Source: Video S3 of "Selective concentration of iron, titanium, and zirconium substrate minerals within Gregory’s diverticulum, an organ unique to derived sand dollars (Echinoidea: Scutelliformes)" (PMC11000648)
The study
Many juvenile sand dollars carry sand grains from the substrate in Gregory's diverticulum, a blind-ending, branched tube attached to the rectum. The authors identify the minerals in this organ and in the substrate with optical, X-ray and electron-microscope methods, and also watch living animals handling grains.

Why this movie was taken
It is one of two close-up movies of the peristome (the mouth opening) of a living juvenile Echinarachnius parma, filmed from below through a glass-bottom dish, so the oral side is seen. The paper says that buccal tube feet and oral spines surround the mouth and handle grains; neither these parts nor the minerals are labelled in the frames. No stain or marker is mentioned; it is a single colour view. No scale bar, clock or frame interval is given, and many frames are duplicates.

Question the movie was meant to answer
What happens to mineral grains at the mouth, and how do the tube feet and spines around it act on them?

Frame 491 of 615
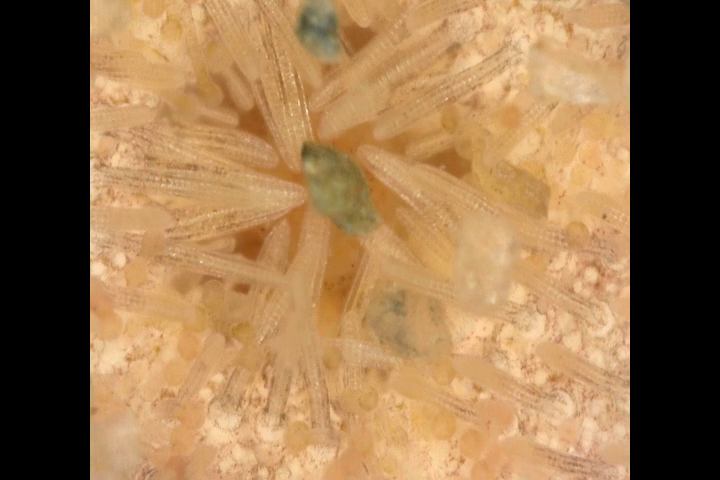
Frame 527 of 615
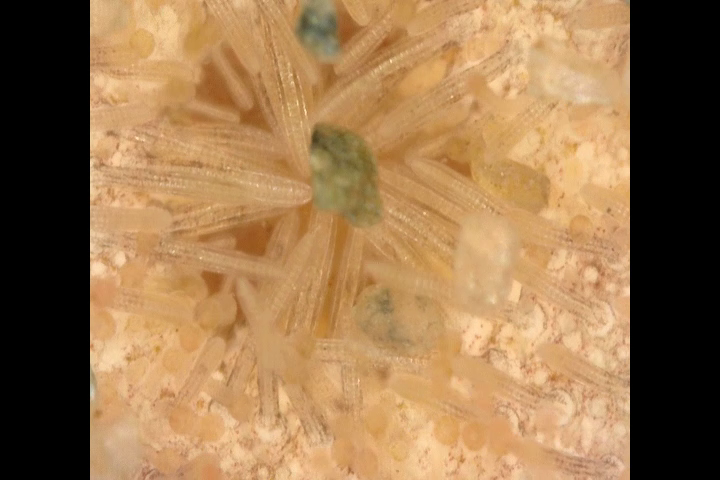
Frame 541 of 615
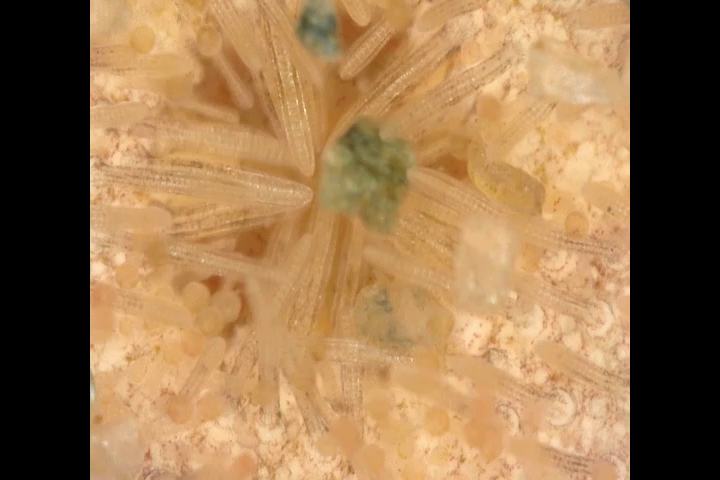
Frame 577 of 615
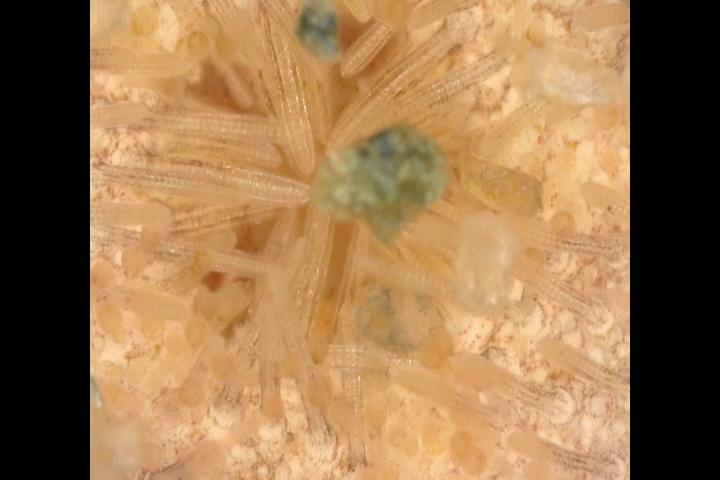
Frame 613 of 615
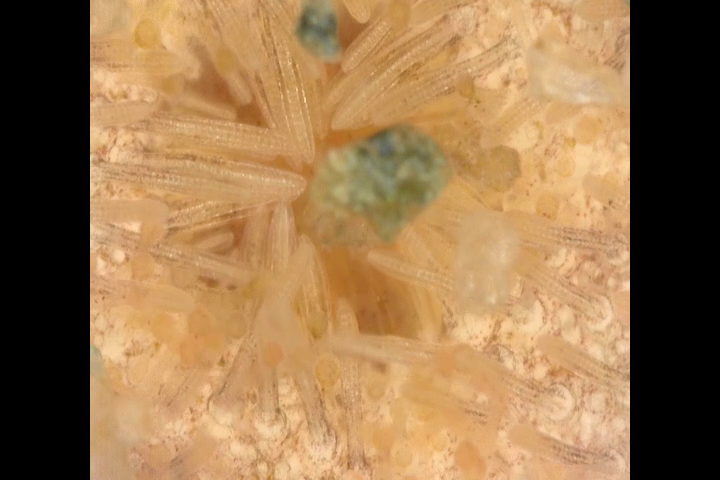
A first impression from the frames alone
A parked grain is taken in only after the first grain is let go, as if grains queue. Seen: the patchy grain lies right beside the mouth at frame 1, shifts out by 37, then stays in a small zone, turning and edging in and out, while the dark grain is worked. It moves in only after the dark grain has rolled off the convergence point and stopped moving. Inference: the peristome may process one grain at a time and hold another in reserve, with loss of contact at the mouth triggering the next intake. Mechanical blocking by the dark grain would give the same order without any signalling. One sequence cannot separate these or exclude coincidence.

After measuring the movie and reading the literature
Sand grains need not wait their turn
In one movie a second sand grain moves to a young sand dollar's mouth just after the first is put aside, but across the paper's three movies only 2 of 6 comparable moments fit grains waiting their turn and 4 do not.

The tests that would settle this, many timed exchanges or removal of a held grain, cannot be run here. What can be counted is six moments in three movies: 2 fit a queue and 4 do not.

In this movie the order is real (1 of 1). A dark grain turned by the spine ring rolls aside between frames 527 and 577 and then lies still, with steps of at most about 1.5 pixels. The patchy grain, nearly fixed at 541-583, starts to shift at about 585-587. By 605-615 its edge is seen at the convergence point, slipping under the dark grain. Two parts of the description are too strong: the grain is not seen to be swallowed, and at frame 1 it already lay almost where it lies at 595, with the dark grain at the mouth. The dark grain's near edge was as close sideways to the mouth then as after its 'release'. A yellow grain nearby also changed at the same time.

One exchange in Video S2 supports the first reader. A large black grain comes up to the ring while a small grain is held at the mouth, waits beside it for roughly 350 frames, and swings to the centre soon after the small one fades from view. This went against my first reading.

The other four moments go the other way. As that black grain takes the centre, a second dark grain comes in with it. Two further grains then arrive together while a black grain is still visible between the spine tips. When one of that pair is lost from view, the other is not taken in during the remaining frames but lies aside. In Video S1 a grain is held beside the mouth for about 150 frames with no grain visible at the centre, then moved in; the magnification is low, so a hidden grain is possible.

So a strict one-at-a-time rule, or a trigger from loss of contact, is not supported. A simpler reading is that several grains are handled at once and that a large grain blocks a neighbour until it shifts. Blocking, preference and coincidence are all untested as causes, and nothing here extends beyond the animals in these three movies.

The paper says that grains are selected, incorporated or discarded by buccal tube feet and spines, and cites this video for discarding, although its file legend says swallowing. The figures opened show anatomy, sizes and X-ray data, not behaviour. What remains new is small: one ordered exchange here and one similar exchange in S2.

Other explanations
1. Mechanical blocking (about 0.45, part of the best explanation). For: large grains and delayed centring in 2 exchanges. Against: both grains were beside the mouth at frame 1; S1 delay with no grain visible at the mouth.

2. Coincident bouts of handling (about 0.3, part of the best explanation). For: the yellow grain changes at the same time. Against: the move follows within about 6-10 file frames of the dark grain stopping, after a long stay; and a similar order occurs once in S2.

3. One-at-a-time gating with a reserve, triggered by loss of contact (about 0.08). For: 2 of 6 moments. Against: 4 of 6.

4. Grain preference, an unwanted grain being tried later (about 0.12). Untested: minerals are not identified.

5. Splicing or focus artefact (about 0.03). Many duplicates but no cut at the event.

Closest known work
PMC11000648 (source, opened) is the nearest. Same: grains selected, incorporated or rejected at the mouth by tube feet and spines. Left as new: only the order in one exchange, a neighbouring grain moving in after a grain is put aside.

PMC13564506 (opened). Same: states that food grooves carry particles to the mouth by oral spines and tube feet. Differs: morphology only.

Chia 1985 and Telford et al. 1985 were seen only as citations. Five searches found nothing on sequential intake; older behaviour papers are largely outside this collection, so this is weak evidence of absence.

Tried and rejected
First colour segmentation failed by jumping onto the dark grain, not used. Tuned dark-grain mask is poor under spines. Patchy-grain tracking fails from 587, replaced by gridded reading by eye. In S2 the fixed mouth disc reads 0 dark pixels at 796-856 because the spine centre had shifted up and right and the dark area was small; occupation there rests on direct views. My earlier statement that S2 flatly contradicts the queue was too strong: one S2 exchange fits the order. No chance test was possible with so few events.

